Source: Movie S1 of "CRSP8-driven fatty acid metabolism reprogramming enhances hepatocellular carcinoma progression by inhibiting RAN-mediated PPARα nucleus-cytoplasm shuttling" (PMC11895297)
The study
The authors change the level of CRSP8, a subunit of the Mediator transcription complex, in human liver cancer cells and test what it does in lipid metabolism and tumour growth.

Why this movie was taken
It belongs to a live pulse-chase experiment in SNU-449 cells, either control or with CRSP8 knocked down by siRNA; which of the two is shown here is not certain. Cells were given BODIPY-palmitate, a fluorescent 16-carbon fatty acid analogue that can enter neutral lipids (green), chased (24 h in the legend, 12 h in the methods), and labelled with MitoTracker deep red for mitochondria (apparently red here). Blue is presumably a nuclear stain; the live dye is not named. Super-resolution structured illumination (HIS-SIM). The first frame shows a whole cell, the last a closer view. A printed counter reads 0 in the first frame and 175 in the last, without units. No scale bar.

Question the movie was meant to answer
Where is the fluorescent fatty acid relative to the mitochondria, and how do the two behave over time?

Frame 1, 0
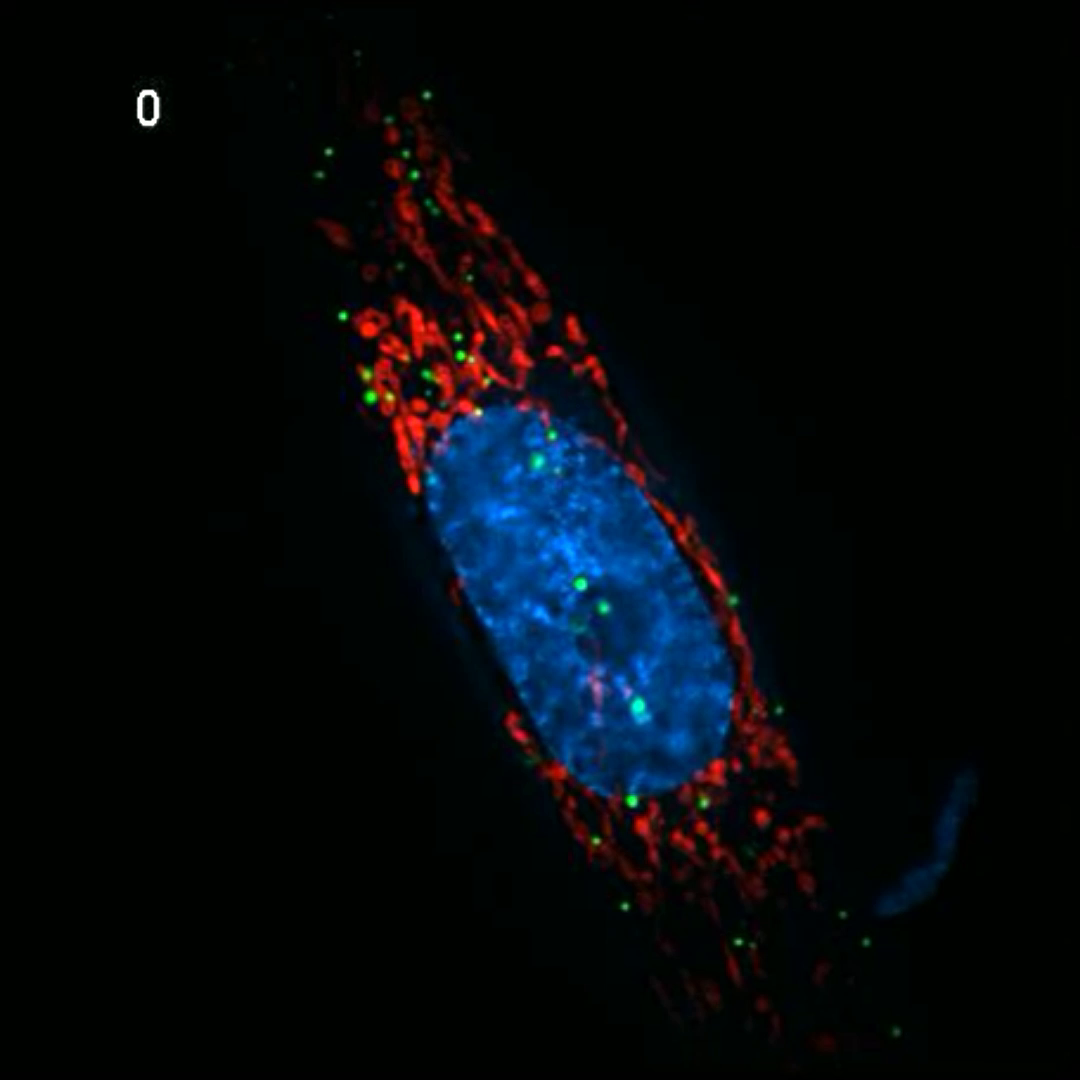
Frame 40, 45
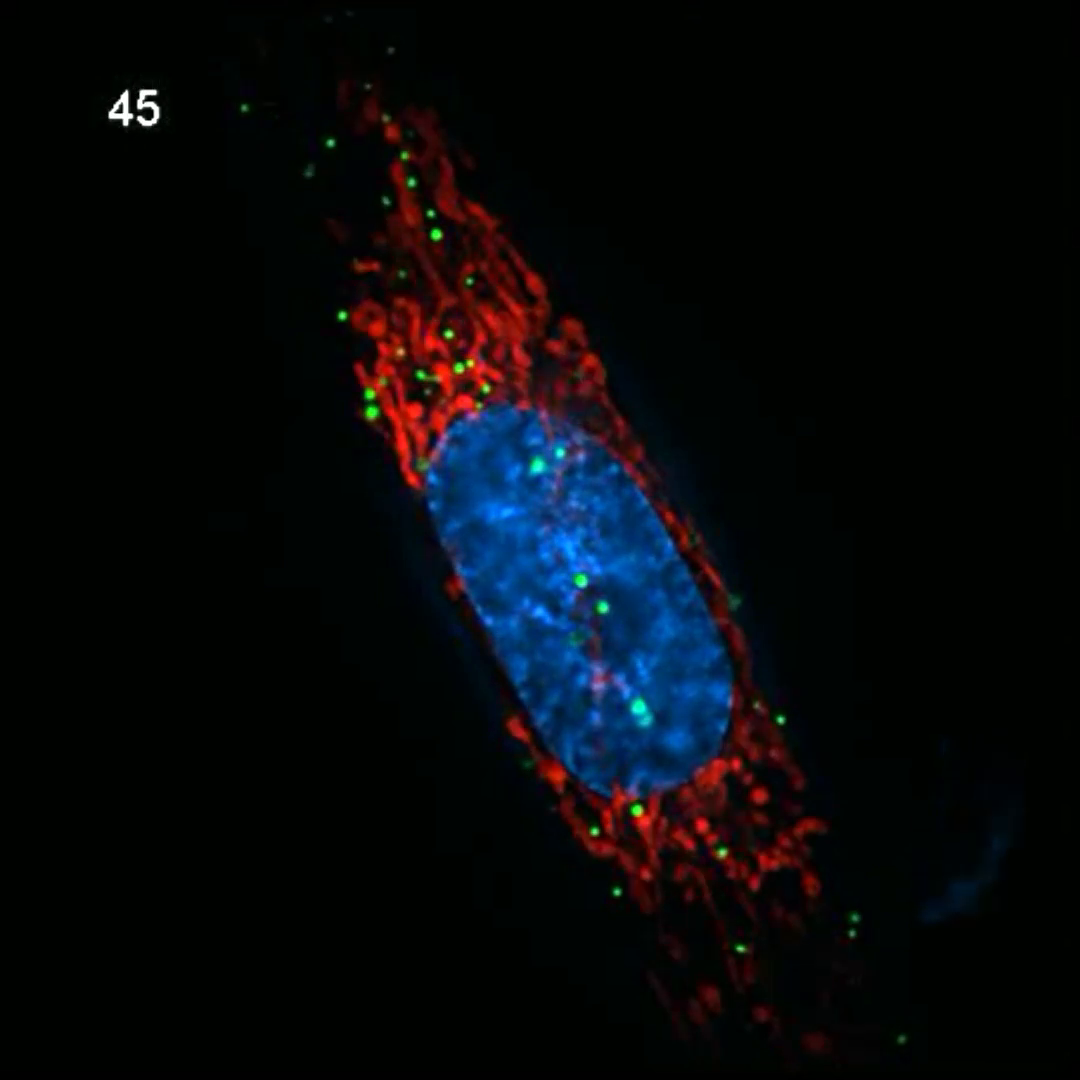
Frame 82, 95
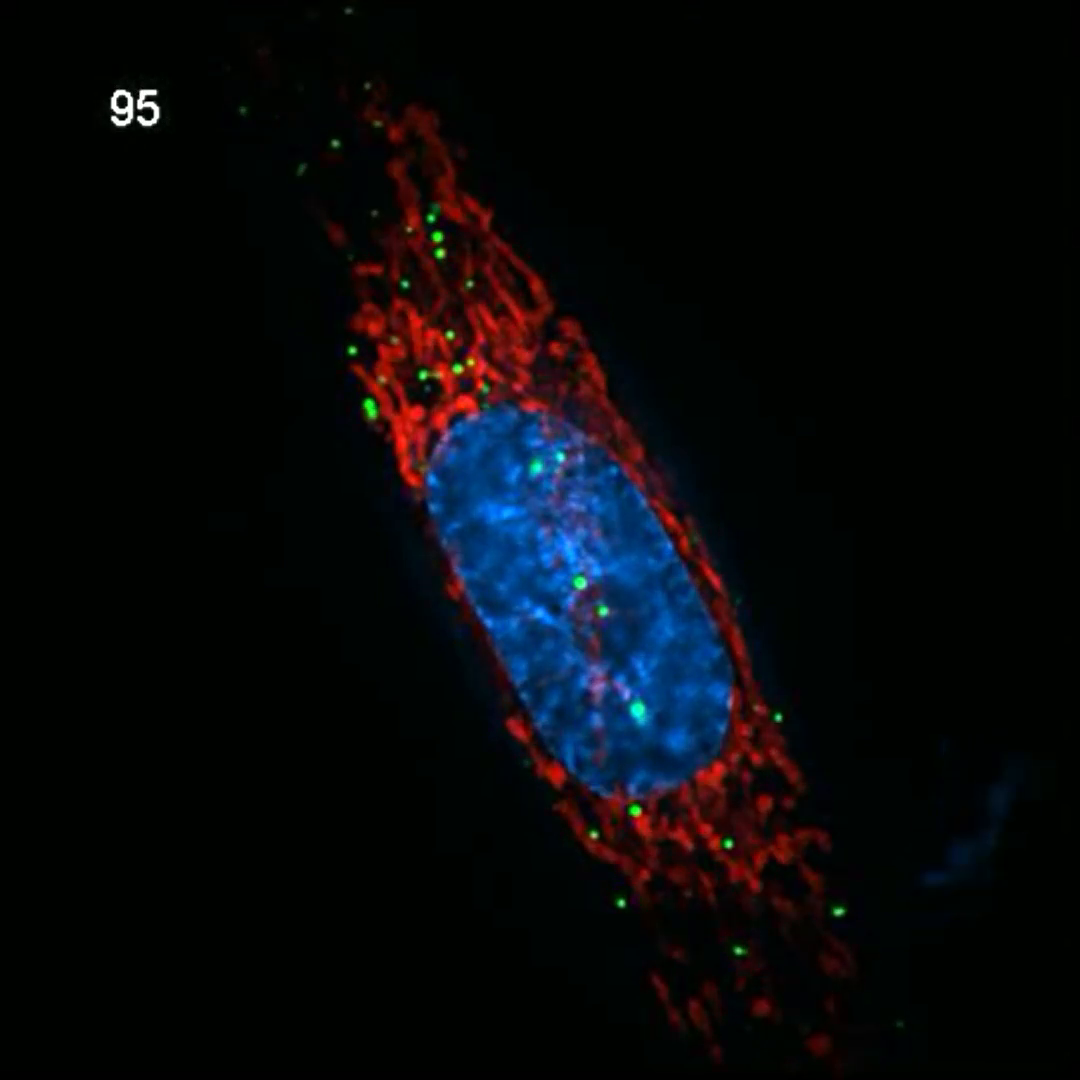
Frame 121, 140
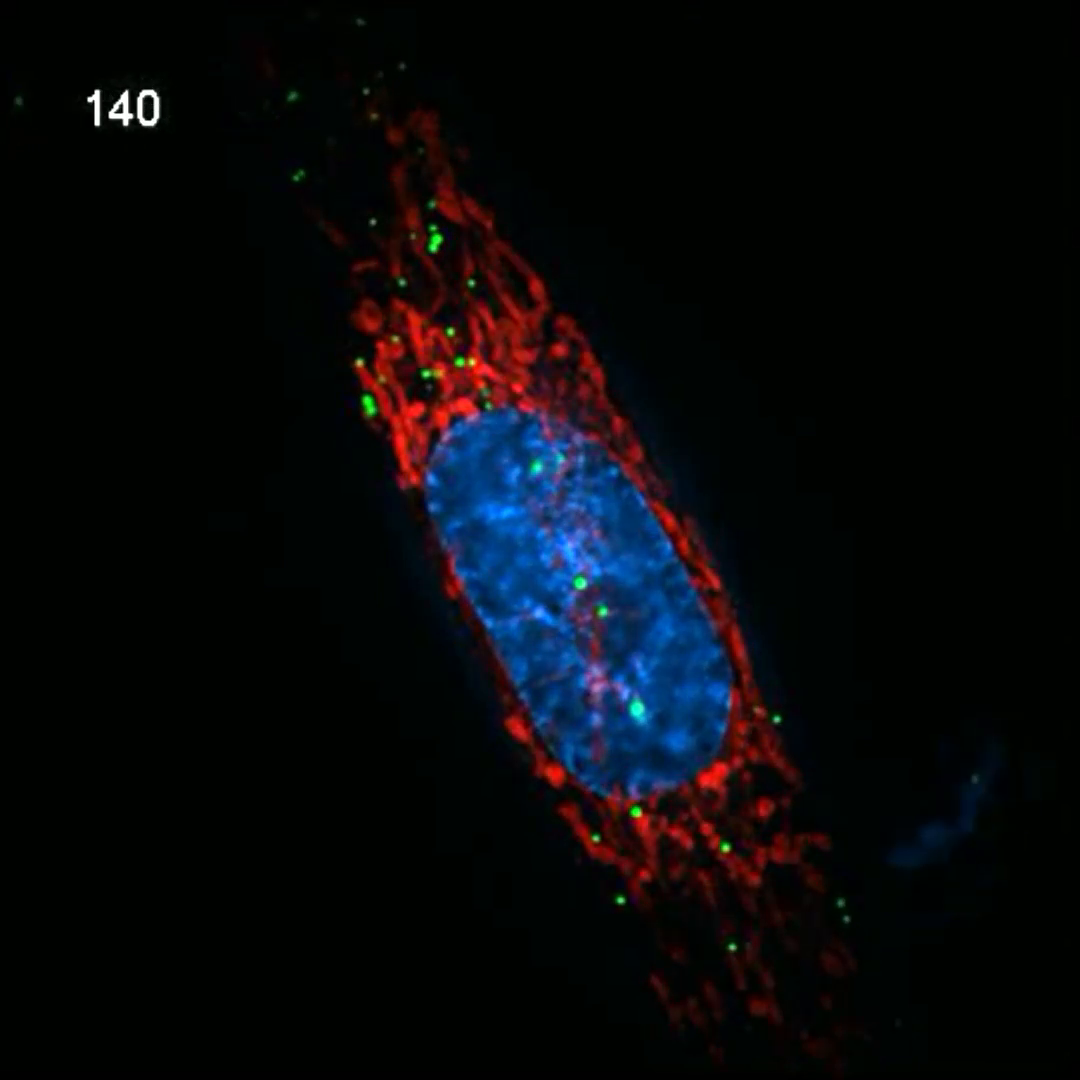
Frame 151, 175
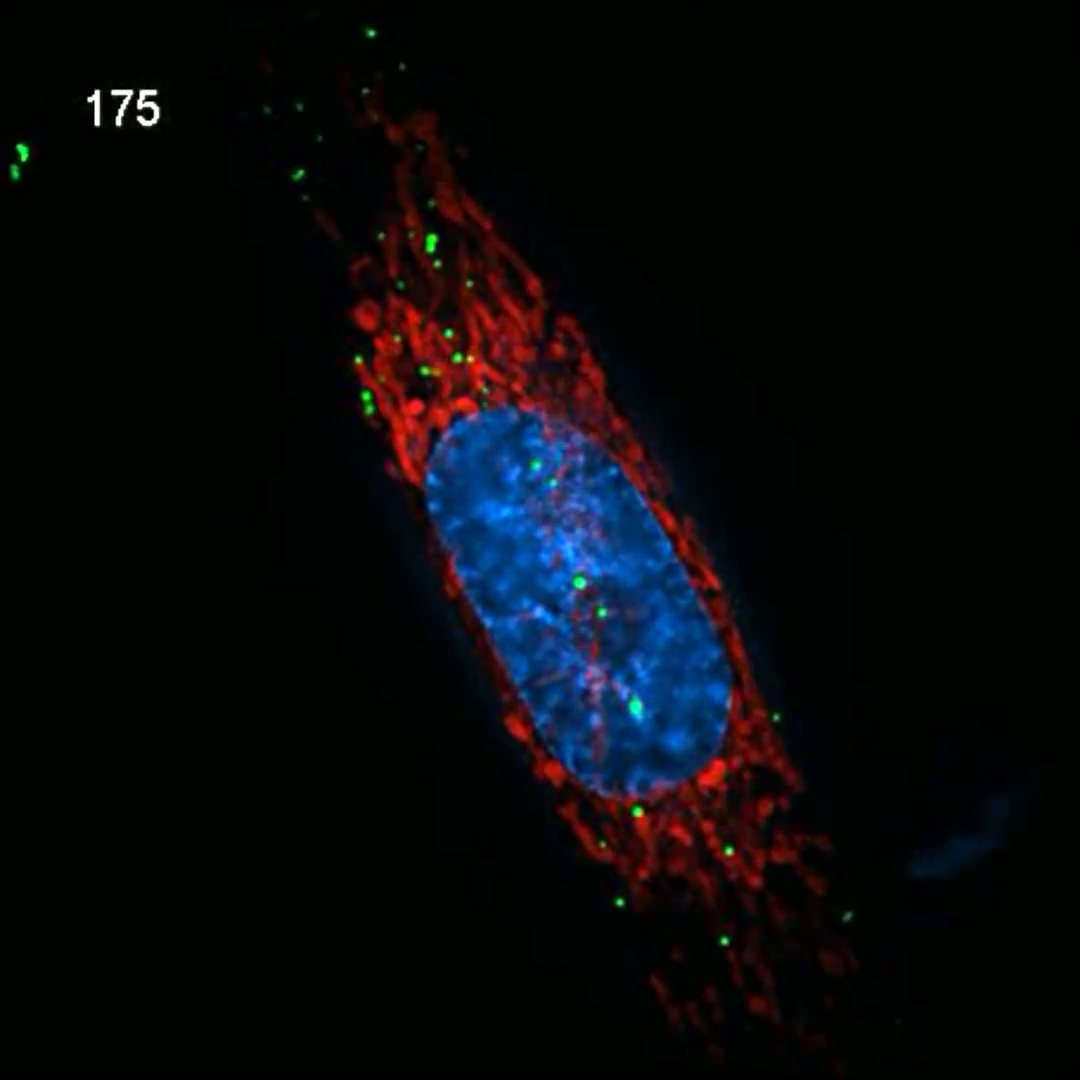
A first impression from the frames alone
Stores over the nucleus stay almost fixed while cytoplasmic stores move: possible nuclear or invagination-held lipid droplets. Seen: several BODIPY-palmitate puncta within the nuclear outline barely change position over 175 counts, while stores in both arms shift, pair and separate. Some lie beside a MitoTracker-marked line. Known: hepatocyte-derived cells can form lipid droplets in the nucleus or within nuclear envelope invaginations. Inference: some may be nuclear droplets, where lipid metabolism would meet transcription, which would matter in a Mediator study. Stores confined above or below the nucleus would look similar in one plane.

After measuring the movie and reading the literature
Fat droplets over the nucleus move less
In two liver cancer cells, fluorescent fat droplets seen over the nucleus moved about half as much as droplets elsewhere, but in the one cell whose nucleus shifted none of the seven droplets over it was carried along with the DNA, so they probably lie against the nucleus and not inside it.

The reader's statement has two parts: fatty-acid stores over the nucleus hardly move while others do, and some may be inside the nucleus or its folds.

The missing test comes first: without z-sections or a lamina marker, depth cannot be seen, and the main cell's nucleus does not move, so the best available test cannot be run there.

The first part is partly right. Over the 36 real time points, well-tracked bright puncta over the nucleus moved a median 2.1 px in about 25 s, against 4.3 in near and 6.1 in far cytoplasm (5, 13 and 11 tracks; p=0.007 in versus out, 0.046 in versus near). The effect weakens when short tracks are kept (p=0.16) or widths are matched (p=0.083). The second movie agrees: 2.6 against 6.2 and 6.3 px (6, 10 and 17 tracks; p=0.008; width-matched 0.02). So it is seen in 2 of 2 cells, mostly in 4 of 5 and 5 of 6 puncta. 'Almost fixed' holds for only 1 of 5 puncta in the main cell; the others stray 4.5-9.8 px from still chromatin.

The second part turns on the companion movie, where the nucleus slides about 8 px. A droplet embedded in chromatin or gripped in a deep fold should be carried along. My first list gave a mixed answer, 8 of 16 followed. Colour explained it: the followers are bright Hoechst texture with clipped blue, not green puncta. Of the real puncta, 7 of 7 departed from local chromatin by 5.0-12.1 px, and 6 of 6 later on, whereas 20 of 25 Hoechst spots followed within 3 px (Fisher p=0.0002). That exclusion was made after the result, on colour rather than motion, and this is one cell.

I infer ordinary cytoplasmic stores pressed against the nucleus or in shallow grooves (about 80%). Against this, mitochondria over the main nucleus were no less mobile than those outside, cytoplasm beside the moving nucleus shifted partly with it, and one steady punctum lies in a Hoechst-poor place, so a deep fold or true nuclear droplet remains possible there. The association with the MitoTracker line is weak once crosstalk is removed.

The paper reports only colocalisation and shows such puncta in Fig. 4K without comment; Fig. S5 adds nothing. The kinds are known: EM found partly surrounded cytoplasmic droplets far commoner than true nuclear ones (13% versus 0.9%). What is left is a small live-cell mobility result, with no evidence of a link to Mediator.

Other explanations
(a) Deep invagination (type II nucleoplasmic reticulum), about 12%. For: branching red line with some puncta beside it; the steadiest main punctum (583,579) sits in a Hoechst-poor spot (0-3rd percentile) and departs <=2.4 px from chromatin. Against: a deep fold should be carried with the nucleus, and 7 of 7 puncta were not; other puncta in the main movie show no Hoechst dip (68-100th percentile). The dip test is weak both ways because of colour crosstalk (isolated cytoplasmic puncta carry R 87, B 98).
(b) True nucleoplasmic droplets, about 5%. For: known in liver-derived cells. Against: 7 of 7 decoupled; only 1 uM fatty acid without oleate load. A droplet loose in nucleoplasm is not excluded.
(c) Size or defocus lowers apparent motion, a contributor, not a location. Main width-matched p=0.083 (not excluded), other movie 0.02; no clear width-mobility relation outside (rho -0.10, p=0.64; -0.33, p=0.10).
(d) Frozen frames or fixed pattern: rejected; 36 distinct time points, puncta shift several pixels and one fades.

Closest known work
Nearest: PMC3849021 (opened, passages): serial EM of human liver; among 466 droplet-containing hepatocytes, 60 (13%) had a nucleus deformed by or partly surrounding a cytoplasmic droplet and 4 (0.9%) a true nuclear droplet; says fluorescence cannot resolve the two. Same ambiguity. Left as new: live measurement of low mobility and of failure to follow a moving nucleus, in 2 and 1 cells.
PMC10133345 (opened, passages): EM of liver biopsies, nucleoplasmic (69%) and invagination-held (32%) droplets; no live cells.
PMC6349838 (opened, passages): Huh7 nuclear droplets from type I reticulum, FRAP with BODIPY-C12; oleate/ER stress, lamina marker; growth, not movement.
PMC10120019 (opened, passages): droplets indent hepatocyte nuclei after oleate.
PMC8846306 (opened, passages): review; widefield nuclear droplets could be cytoplasmic ones in invaginations.
PMC9243388 (opened, passages): nucleoplasmic reticulum review. PMC5268491 (opened, passages): HepG2 and rat hepatocyte nuclear droplets, 2-10% of all, fixed.
Searches on droplet mobility, fatty-acid tracking and nuclear grooves gave no direct match.

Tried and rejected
Punctum-centred red proximity (p<0.001): discarded, puncta carry red by colour crosstalk; the annulus version is weak (main 0.16 and 0.02; other movie 0.40 and 0.10). Hoechst-dip test: inconclusive for the same reason. Unmatched decoupling list: 8 of 16 followed the nucleus at t=24 and 6 of 15 at t=34, until colour showed the followers to be Hoechst texture; (449,452) was also texture and is not counted as decoupled; (484,454) jumped 48 px and was a tracking failure. Earlier statement that (530,400) is a punctum was wrong. (611,639) at the nuclear rim had a poor chromatin match (about 0.5) and was not used. Local maxima in a check fix peaks to whole pixels, adding about 1 px error.

